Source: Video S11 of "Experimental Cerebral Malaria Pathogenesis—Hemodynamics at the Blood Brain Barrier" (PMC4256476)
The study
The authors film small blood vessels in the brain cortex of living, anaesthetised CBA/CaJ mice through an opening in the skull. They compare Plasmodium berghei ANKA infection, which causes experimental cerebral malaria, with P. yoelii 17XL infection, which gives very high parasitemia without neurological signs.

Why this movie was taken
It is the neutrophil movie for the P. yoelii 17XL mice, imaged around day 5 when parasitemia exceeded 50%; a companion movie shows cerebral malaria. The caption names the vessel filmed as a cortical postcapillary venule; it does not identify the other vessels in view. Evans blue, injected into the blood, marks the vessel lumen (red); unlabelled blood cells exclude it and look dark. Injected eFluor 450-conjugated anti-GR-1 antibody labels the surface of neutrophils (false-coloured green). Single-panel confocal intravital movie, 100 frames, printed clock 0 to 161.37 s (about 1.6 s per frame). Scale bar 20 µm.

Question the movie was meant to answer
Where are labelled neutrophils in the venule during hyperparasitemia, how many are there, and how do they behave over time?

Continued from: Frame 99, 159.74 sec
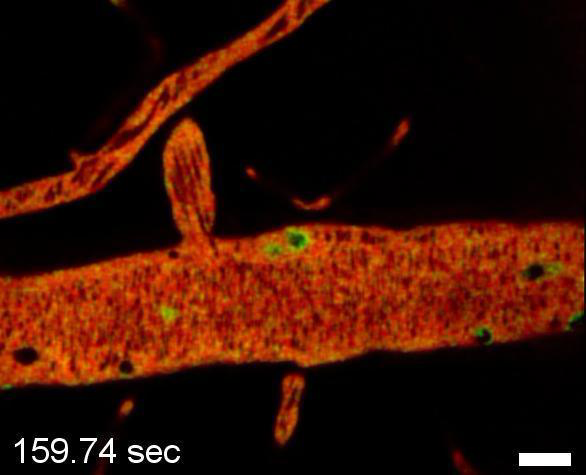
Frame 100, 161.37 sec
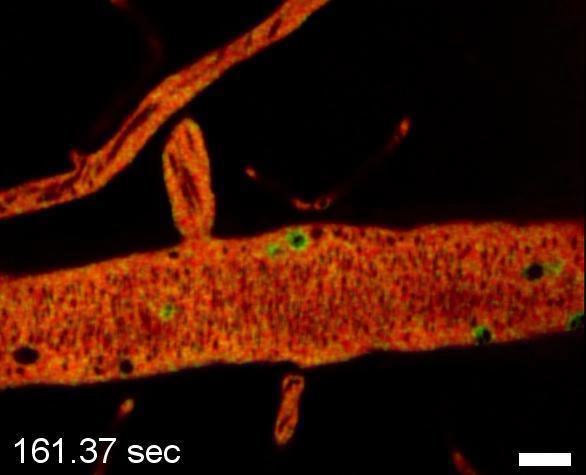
The movie ends with the venule's few neutrophils still arrested as blood flows past. The clear GR-1-positive cell bodies have held their places for 161 seconds, with no lasting recruitment, detachment or wall crossing seen. Some adhesion is therefore compatible with an open, perfused venule in this hyperparasitemic mouse, although one optical section cannot give the total number of cells.

The faint labelled patch now shows a darker centre within its label, favouring a cell on the wall near the focal plane over a fragment, though one frame is weak evidence. It lies about 11 µm from where it began, so it has crawled. The faint label at the lower wall is gone again; because it has come and gone at one place, this is probably a cell at the edge of the section and not a detachment.

In the side branch, fine streaks regroup into a central cluster and the neck fills with dye, again fitting uneven red-cell spacing. Small dark profiles reappear beside the lower wall and next to the labelled pair, probably slow marginal red cells. The junctional remnant persists inside the lumen, probably the rear of a leukocyte that crept about 8 µm toward the branch. The lumen edge shows no visible leak.

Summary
The postcapillary venule, about 43-46 µm wide, drains cortical blood and is a usual site of leukocyte adhesion. About six GR-1-positive cells, presumably neutrophils, were already there at 0 s. Their bodies held their places to within 1-2 µm until 161 s as red cells moved past, so they were probably integrin-bound to endothelium. They were not inert: one at the lower wall stretched a GR-1-rich projection to about 5 µm, held it until about 55 s, then withdrew it by about 80 s.

Other cells crawled, all toward the same end of the venule. A faint labelled cell covered about 11 µm, fastest at about 10 µm/min around 64-85 s, with a pause around 100-120 s. An unlabelled leukocyte at the upper wall moved at up to 10 µm/min and left the optical section by about 78 s. Another near the lower wall crept about 4 µm by 100 s and stopped. The profile beside the side-branch junction advanced about 8 µm by 127 s and then mostly left the section, its rear last, so it was probably a leukocyte rather than an endothelial fold.

Red-cell streaks kept changing in the narrower vessels, with brief sparse stretches (138, 148 s) that refilled. Brief labelled signals left within seconds. I saw no sustained blockage, dye leak or wall crossing.

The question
This movie answers it partly. Labelled cells lie within the lumen, mostly along its margins: a pair near the side branch, others along the lower wall, and one beside a dark cell at the far end. About six are visible, plus the faint crawling cell and a faint patch that comes and goes at one spot on the lower wall. Most stay arrested; the faint cell crawls. None clearly rolls, detaches or crosses the wall.

One optical section and 161 s cannot give total number or slow recruitment, and 1.6 s sampling could miss fast rolling cells. The common GR-1 antibody also recognises Ly6C on inflammatory monocytes (PMC4401438). In the companion cerebral-malaria movie I count about eight labelled cells, also staying in place for 80 s, in a field only about 130 µm across against 225 µm here. That fits more neutrophils in cerebral malaria, but one movie of each proves nothing. The uninfected movie I checked shows no persistent dye-excluding cells.

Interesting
1. The unlabelled cells crawl while most labelled ones stay. They could be monocytes or T cells. In the companion movie of the same infection, a CD8-labelled cell crept about 2-3 µm/min, close to the slow cell near the lower wall; this is suggestive only. I am fairly confident these are leukocytes, but not of their type. CD8, Ly6G and CCR2 labelling with z-stacks could test this.

2. All four crawling profiles moved the same way along the venule, which is moderately certain; why is a guess. In inflamed muscle venules neutrophils crawl mostly with or across the flow, slowing when Mac-1 or ICAM-2 is blocked (PMC4007766). Flow may bias them here, but its direction cannot be read. Fast line scans to give direction, with integrin blockade, would tell. The antibody itself may also matter, as anti-Ly6G reduces neutrophil stalls in brain capillaries (PMC11710767).

3. Discrete dark ovals along the venule walls were seen from about 80 s and became commoner from about 90-100 s, coming and going. They are probably slow marginal red cells. Over the movie the lumen profile also widened by 1-3 µm, so a slow depth shift could have made them more visible, and could have helped some cells leave the section. Slight dilation is the alternative. Labelled red cells, with repeated z-stacks, would separate these.

